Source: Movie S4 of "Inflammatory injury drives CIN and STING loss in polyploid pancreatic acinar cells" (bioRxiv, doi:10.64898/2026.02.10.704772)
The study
The authors use mouse pancreatitis and organoids grown from primary mouse acinar cells (mADOs) to study what binucleated and other polyploid acinar cells do during regeneration. In culture, acinar cells turn into duct-like cells and become smaller.

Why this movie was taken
It is one of a set following binucleated cells in organoids from EGFP-Tuba mice, which express EGFP fused to α-tubulin and so label microtubules, including any mitotic spindle. No drug treatment is stated. The signal (called cyan, blue in the frames) is the only channel; there is no separate nuclear or membrane marker. Single panel, maximum intensity projection of a confocal stack (20x air objective, 2 µm z-steps). The caption says "at 12", probably day 12 of culture. Frames are 10 min apart; the printed clock runs from 29:30 to 33:40, read as h:min. Its zero point is not stated. Scale bar 10 µm.

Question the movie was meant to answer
How do the two nuclei lie relative to the cell's shape, and what do the microtubules and the cell do over time?

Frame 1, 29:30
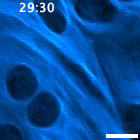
These are cultured acinar cells that have probably become duct-like, and their EGFP-α-tubulin reports both microtubules and free tubulin dimers. Interphase nuclei exclude tubulin, so each nucleus appears as a dark hole in the labelled cytoplasm. Two rounded nuclei, each about 10 µm across, lie almost touching, with only a thin tubulin-containing strip between them. No cell border is evident there, so they probably share one binucleated cell, though without a membrane marker two tightly apposed or overlapping cells cannot be excluded in this projection.

The cell is in interphase: both nuclei have smooth, intact outlines, and there is no spindle or mitotic rounding. Microtubules skirt the nuclei, most strongly along the side facing the neighbouring elongated cells, whose thick parallel bundles suggest stretched, spread cells. The line joining the two nuclei runs roughly parallel to those bundles, but the cell's own long axis cannot be traced. The slender dark strip between bundles could be a flattened nucleus or a gap between cells.

In other cells, microtubules and their motors position nuclei, and at mitotic entry the array is rebuilt into a spindle. A binucleated cell entering mitosis could pool both chromosome sets on one spindle or form a multipolar one. The recording tests whether this pair stays in interphase, shifts relative to cell shape, or divides.

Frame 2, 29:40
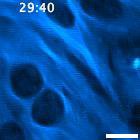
The binucleated cell stays in interphase and carries its two nuclei as a unit. Both still exclude tubulin behind intact borders, with no spindle, and their spacing and the angle of the line joining them are essentially unchanged. Both are displaced by about 1.6 µm, but neighbouring nuclei and microtubule bundles shift the same general way, so this is mostly movement of the whole tissue or sample, not active nuclear transport. The nuclei are slightly less round, and the lower one now tapers toward its partner. Forces from the surrounding cytoskeleton or a small rotation could explain this, and one interval cannot separate them.

The elongated neighbours keep their aligned bundles, although the bundle beside the dark strip looks broader, through rearrangement or a change in focal depth.

A compact, tubulin-rich focus about 2 µm across appears in the neighbouring territory, well away from the pair. It could be a centrosome or spindle pole, a midbody, or a bright fragment; its identity is open.

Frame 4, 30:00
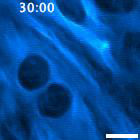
The binucleated cell remains in interphase while the tissue carries it along. Both nuclei still exclude tubulin and no spindle forms. They move together by about 3 µm in 20 min, and the nucleus beyond the thick bundle moves the same general way by about 4 µm, so collective migration, organoid deformation or sample drift explains this better than microtubule motors moving the pair. The spacing (about 11 µm centre to centre) and the angle of the line joining the nuclei barely change. The lower nucleus has lost its taper and is round again, so that shape was a passing deformation.

The neighbours' microtubule bundles stay aligned, and the one nearest the pair is now a longer, straighter track.

The tubulin-rich focus, if it is one object, travels 8–9 µm per interval, first against the tissue's movement and then turning to overlap the end of the thick bundle. Such wandering makes a spindle pole or an anchored centrosome less likely; it is probably a loose midbody remnant or tubulin-containing debris, and projection could create the apparent contact.

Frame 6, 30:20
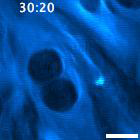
The binucleated cell is still in interphase, but its two nuclei draw together and may be starting to shift relative to their surroundings. Both still exclude tubulin behind smooth borders, with no spindle. They ride about 3 µm with the tissue, as the nucleus beyond the thick bundle also does, while the line joining them turns by roughly 10°, mostly in the last 10 min. The nearby bundle turns the same way by about half as much, so tissue rotation accounts for part of this; the bundle hardly turns in the last 10 min, which hints at a movement of the pair itself. The nuclei also come closer, from about 11 to 9.7 µm centre to centre, and seem to touch or overlap; cytoplasmic squeezing, motor forces or tilting in depth could all do this.

Microtubules now form a continuous band along the pair's flank facing the bundles, probably crowded there by the nuclei. The neighbour's track looks thinner and shorter, so its earlier lengthening did not last.

The tubulin-rich focus, if one object, pauses for 10 min, then shifts about 10 µm against the tissue to that track's end. Such stop-and-go movement fits a mobile midbody remnant or debris.

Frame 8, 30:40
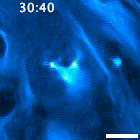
The binucleated cell enters mitosis and dismantles both nuclei together. At 30:30 the pair still excludes tubulin, but the nuclei are closer and the line joining them has turned a further 14° or so in 10 min, while the neighbouring bundle turns only a few degrees, so the pair is now rotating within its surroundings. A small tubulin-rich aster lights up beside the lower nucleus, probably a maturing centrosome in prophase. Ten minutes later both holes are gone, so both envelopes have broken down within one interval. Such synchrony favours one shared cytoplasm over two apposed cells.

A single V-shaped array about 7 µm across replaces the nuclei, with bright foci at its two tips and near its vertex. This suggests a three-poled prometaphase spindle, though projection could make a tilted or unfinished bipolar one look this way, and diffuse signal beyond the vertex could hide another pole. The cytoplasm around it dims, and the microtubule band flanking the nuclei disappears, as expected when the interphase array disassembles and its tubulin feeds the spindle.

The late nuclear shift may therefore have been premitotic. The wandering focus stays separate from the array, which further supports debris or a midbody remnant.

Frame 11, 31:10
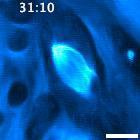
The binucleated cell gathers its microtubules into one shared, essentially bipolar spindle and has reached late metaphase or the start of anaphase. By 30:50 the V-shaped array is a dense spindle about 13 µm long, with one pointed pole and two tips at the other end. At 31:00 it is a compact barrel about 12 µm long, probably metaphase. Ten minutes later it reaches about 19 µm, as expected when the poles push apart, although less tilt in depth could exaggerate this. It shows one broad dim middle zone, not two separated bars, so the unlabelled chromosomes have not visibly parted.

The earlier three-poled array was thus largely transitional. In other cells with extra centrosomes, the motor HSET helps cluster them into two poles (PMC4802056); the still broad, two-tipped far end suggests incomplete clustering.

The spindle first lies steeply across the line that joined the two nuclei, more than 50° from it. It then turns by roughly 30°, almost all before 31:00, to within about 10° of the cell's long axis, which the tubulin-depleted cytoplasm now outlines. Cortical dynein pulling probably contributes. The separate bright focus stays apart from the spindle whenever it is visible.

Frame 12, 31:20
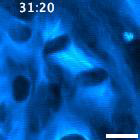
The cell pulls its chromosomes apart into two sets and is now in late anaphase or early telophase. Two tubulin-excluding bars, roughly 9 and 7 µm long and about 16 µm apart, are probably the segregated chromosome masses, seen only as shadows because DNA is unlabelled. Their separation within one 10 min interval places the main chromosome movement between 31:10 and 31:20. Dimmer polar microtubule arrays lie beyond them, about 24 µm apart against a 19 µm spindle before, which fits anaphase B elongation. Between them the remaining microtubules form a dense midzone of near-parallel bundles. In other cells, PRC1 and kinesins crosslink and slide such bundles and help position the furrow; no clear furrow or membrane gap is visible yet.

Only two masses appear, so the two nuclei probably pooled their chromosomes for one bipolar division. The two-tipped far end produced no third set; its mass is shorter and slightly thicker than the other. Lagging chromosomes cannot be assessed.

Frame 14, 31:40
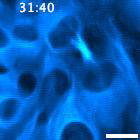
The cell moves into telophase and is probably completing one bipolar cytokinesis. The midzone microtubules, about 7 µm across at 31:20, narrow stepwise to a single intense bundle about 3 µm wide and 10 µm long. A contractile ring closing around the midzone would compact it this way, and tubulin-poor notches on both sides of the bundle fit a furrow. The larger notch, facing the elongated neighbours, is rounded and at least as tubulin-poor as the re-forming nuclei, so a nucleus at another depth cannot be excluded there; no bar like the two chromosome masses occupied that place at 31:20. No membrane is labelled, so ingression is inferred, and a mature midbody is not yet distinct.

The chromosome shadows thicken by 31:30, when fibres still radiate from the far pole, then become two smooth-edged tubulin-excluding bodies about 10 µm across. Their envelopes have probably re-formed, with decondensing chromatin swelling the nuclei. The polar arrays fade into more even labelling as interphase microtubules begin to return.

Each daughter thus seems to receive one nucleus, although both look lobed, the lower with a fainter cleft. Lobes are common while telophase nuclei reassemble, but incomplete fusion of chromosome groups or two overlapping nuclei remains possible.

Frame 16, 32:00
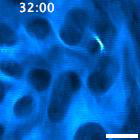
The dividing cell finishes compacting its central spindle into an intercellular bridge, so cytokinesis is far advanced but abscission is not yet visible. By 31:50 the tubulin bundle, previously about 3 µm wide, is about 1 µm across. At 32:00 its bright part is 5–6 µm long and remains curved, as expected of tightly bundled midbody microtubules after near-complete furrow closure. The bend suggests the daughters or surrounding tissue are pushing on the bridge; the nuclei stay about 18 µm apart.

Both daughters are rebuilding interphase microtubules, as labelling strengthens around them. A distinct bundle curves around the upper nucleus toward the bridge, but without a membrane marker it could belong to that daughter or to the cell beside it.

Each daughter still appears to hold one tubulin-excluding territory, but neither is simply round. The upper looks almost oval at 31:50, then waisted at 32:00; the lower changes from two lobes to a round body with a fainter extension toward the bridge. Nuclear reshaping or rotation could explain this, so one lobed nucleus and two overlapping nuclei remain indistinguishable.

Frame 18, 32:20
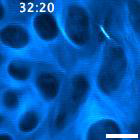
The daughters remain joined by their intercellular bridge, so abscission is still not evident about 30 min after the furrow appeared nearly closed. By 32:10 the curved tubulin bundle has straightened and thinned, and its bright part stays about 5 µm long. A faint tail now extends from it toward the lower nucleus. Straightening suggests that daughter spreading or tissue movement is putting tension on the bridge, although the nuclei stay about 17 µm apart.

Both daughters have smoother interphase nuclei. The upper loses its waist and becomes one oval of about 7 × 12 µm. The lower becomes one bean-shaped territory about 16 µm long, its formerly faint extension now as tubulin-poor as the rest. This favours one reassembled nucleus per daughter, though overlapping nuclei in the lower cell remain possible.

The bundle beside the upper nucleus fades, then brightens along the border with a neighbouring nucleus without reaching the bridge, so it may belong to that neighbour.

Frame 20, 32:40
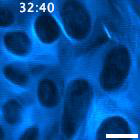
The daughters rebuild interphase nuclei while still joined by their bridge, now about 50 min after the furrow seemed nearly closed. The bridge's tubulin bundle stays bright at 32:30, then dims and shortens slightly to about 4–4.5 µm. In other cells, bridge microtubules are cut before the membrane (PMC10908825), so this may be early disassembly, but one frame cannot exclude a tilt or depth change. No cut is visible, and the faint tail toward the lower daughter persists.

The upper nucleus widens steadily from about 7 to 8–9 µm, and the lower loses its bean shape to become a smooth oval about 15 µm long. Both exclude tubulin more clearly, as expected of sealed, expanding nuclei. This strengthens the case for one nucleus per daughter, and so for a binucleated cell yielding two mononucleated, probably polyploid daughters; DNA content is unmeasured.

The nuclei move from about 17 to 19 µm apart. Neighbours on the side away from the bridge shift the opposite way to the upper daughter, so tissue deformation or daughter spreading explains this better than uniform drift.

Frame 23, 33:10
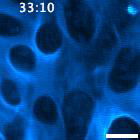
The daughters are probably dismantling the microtubules of their bridge, a step toward separation. The tubulin rod bends beside the lower daughter at 32:50, then dims in each frame to a thin, faint thread of nearly unchanged length, about 5 µm. A decline sustained over 30 min supports early disassembly over a passing tilt, although cytoplasm around the bridge also dims, so some loss may reflect depth. No cut is visible about 80 min after the furrow seemed nearly closed, and abscission could not be confirmed without a membrane marker.

Each daughter still shows one tubulin-excluding nucleus, now roughly 20–21 µm apart; the upper tapers toward the bridge. The bridge and lower nucleus shift about 3 µm together, while several neighbours on the opposite side move about 5 µm in a different direction. Tissue shear therefore probably contributes to the separation.

A tubulin-poor zone widens beside the bridge; it could be thin cytoplasm, an intercellular space or another nucleus out of focus. A compact tubulin-rich focus appears beyond the bridge, but cannot be linked to the earlier one.

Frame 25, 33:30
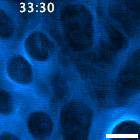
The daughters no longer share a recognisable tubulin bridge, which fits completed disassembly of its microtubules but does not prove abscission. The faint thread between them is gone at 33:20, leaving at most a dot about 1 µm across nearer the upper daughter, and that too is absent at 33:30. The dot could be a midbody remnant. However, contrast falls around the daughters and new tubulin-poor areas emerge elsewhere, so tissue moving in depth may also hide the bridge. A tubulin-free membrane link would be invisible here.

Each daughter still appears to hold one intact interphase nucleus. The upper loses its taper toward the bridge and becomes a blunt oblong, perhaps as local tension relaxes. The pair moves slightly farther apart, from about 21 to 23 µm, each shifting roughly 3 µm in diverging directions while neighbours also move 3–5 µm, so tissue deformation probably still contributes.

The tubulin-poor zone between them looks more rounded, making another nucleus somewhat likelier than a simple gap. The compact focus leaves view and remains unidentified.

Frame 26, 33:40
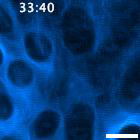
The daughters remain in interphase, each apparently with one tubulin-excluding nucleus, and no microtubule bridge reappears between them. A third consecutive frame without the thread makes its disassembly more likely than a brief loss of focus, but abscission remains unproven without a membrane marker.

The nuclei stay about 23 µm apart, so their separation has paused. The upper one rounds from a blunt oblong into a smooth oval of about 9 × 14 µm, probably as surrounding forces ease or redistribute. The lower one is only partly in view and faintly bordered, so a second overlapping nucleus there cannot be excluded. Nearby nuclei shift 1–2 µm and change shape, so the tissue is still deforming.

The tubulin-poor zone between the daughters loses its rounded outline, weakening the earlier case for another nucleus.

Overall, the movie best supports a binucleated cell resolving into two mononucleated daughters through one essentially bipolar division; their ploidy is unmeasured.

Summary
The binucleated cell pooled two nuclei into one essentially bipolar division. From 29:30 to 30:20 it stayed in interphase, both nuclei excluding EGFP-α-tubulin and moving mainly with the tissue. They drew together and, most clearly by 30:30, turned relative to the neighbouring bundles before both envelopes broke down between 30:30 and 30:40. That synchrony supports a shared cytoplasm. A single array with three foci replaced them and became a bipolar spindle by 30:50, lying steeply across the former internuclear line; it rotated about 30° toward the cell's long axis by 31:00. Two chromosome shadows separated about a midzone between 31:10 and 31:20. By 31:40 the midzone had narrowed to an intense bundle between two re-forming nuclei, implying furrow closure. By 31:50–32:00 it was a thin intercellular bridge. Daughter nuclei became smooth and interphase-like by 32:40, and the bridge microtubules faded and vanished by 33:20–33:30. Thus spindle microtubules gathered the chromosomes, separated them and then became the bridge. Their loss, about 90 min after near closure, resembles the microtubule cut in HeLa cells, where the membrane is cut much later (PMC10908825), so abscission is not proven. DNA content is unmeasured.

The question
The movie largely answers it. Fate is fairly clear: a transient three-foci array becomes one bipolar spindle, and one cell apparently becomes two mononucleated daughters (30:40–32:40), although the lower nucleus was ambiguous until about 32:20 and is poorly seen at 33:40. The nuclei lie lengthwise: their joining line runs at about the angle of the neighbouring bundles at 29:30, turns about 10° by 30:20 and a further 14° by 30:30, yet stays within roughly 15° of the long axis that the tubulin-depleted cytoplasm outlines at 30:50–31:10. That outline is mitotic and partly out of view, so the interphase shape is inferred, but the authors' caption also describes nuclei along the long/division axis, an initial multipolar spindle and a bipolar division. The division axis at 31:40 lies close to the 29:30 internuclear line, but 25–30° from the line just before envelope breakdown. In the companion recording Movie S5, also captioned as long-axis, a three-poled array persists into a multipolar division; in Movie S3, captioned as short-axis, a compact spindle gives a bipolar one. One cell of each kind, without a membrane marker, cannot show whether nuclear placement sets spindle geometry.

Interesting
1. The spindle passes from three apparent foci (30:40) to two main poles, its far end still two-tipped at 30:50 and 31:10. The cell may cluster extra centrosomes; moderate confidence, since tilt could mimic this. Epithelial cells are reported to cluster poorly even with HSET, because E-cadherin lowers cortical contractility (PMC5748979), so contractility may help decide the outcome here. Test with labelled centrin and chromosomes, with and without HSET or contractility inhibition; look for lagging chromosomes.

2. The nuclei touch or overlap and turn just before envelope breakdown (30:20–30:30), beyond the turning of the nearby bundle. In other cells BICD2 recruits dynein to nuclear pores in G2 and helps position nuclei and centrosomes (PMC2850381); such dynein might bring the two chromosome sets within reach of one spindle. Low confidence, because tissue squeezing also fits. Test with nuclear and membrane markers in 3D while depleting BICD2.

3. Each daughter nucleus covers at least 90–100 µm² at 32:40 (the upper one is partly cropped), against about 80–85 µm² for each parental nucleus at 29:30 and about 50 µm² for several neighbours. Ordinary daughters would usually start smaller than their parent nucleus, so this fits pooled, polyploid genomes. Low to moderate confidence, because flattening enlarges projected area. Test with 3D nuclear volumes, DNA quantification and chromosome FISH.

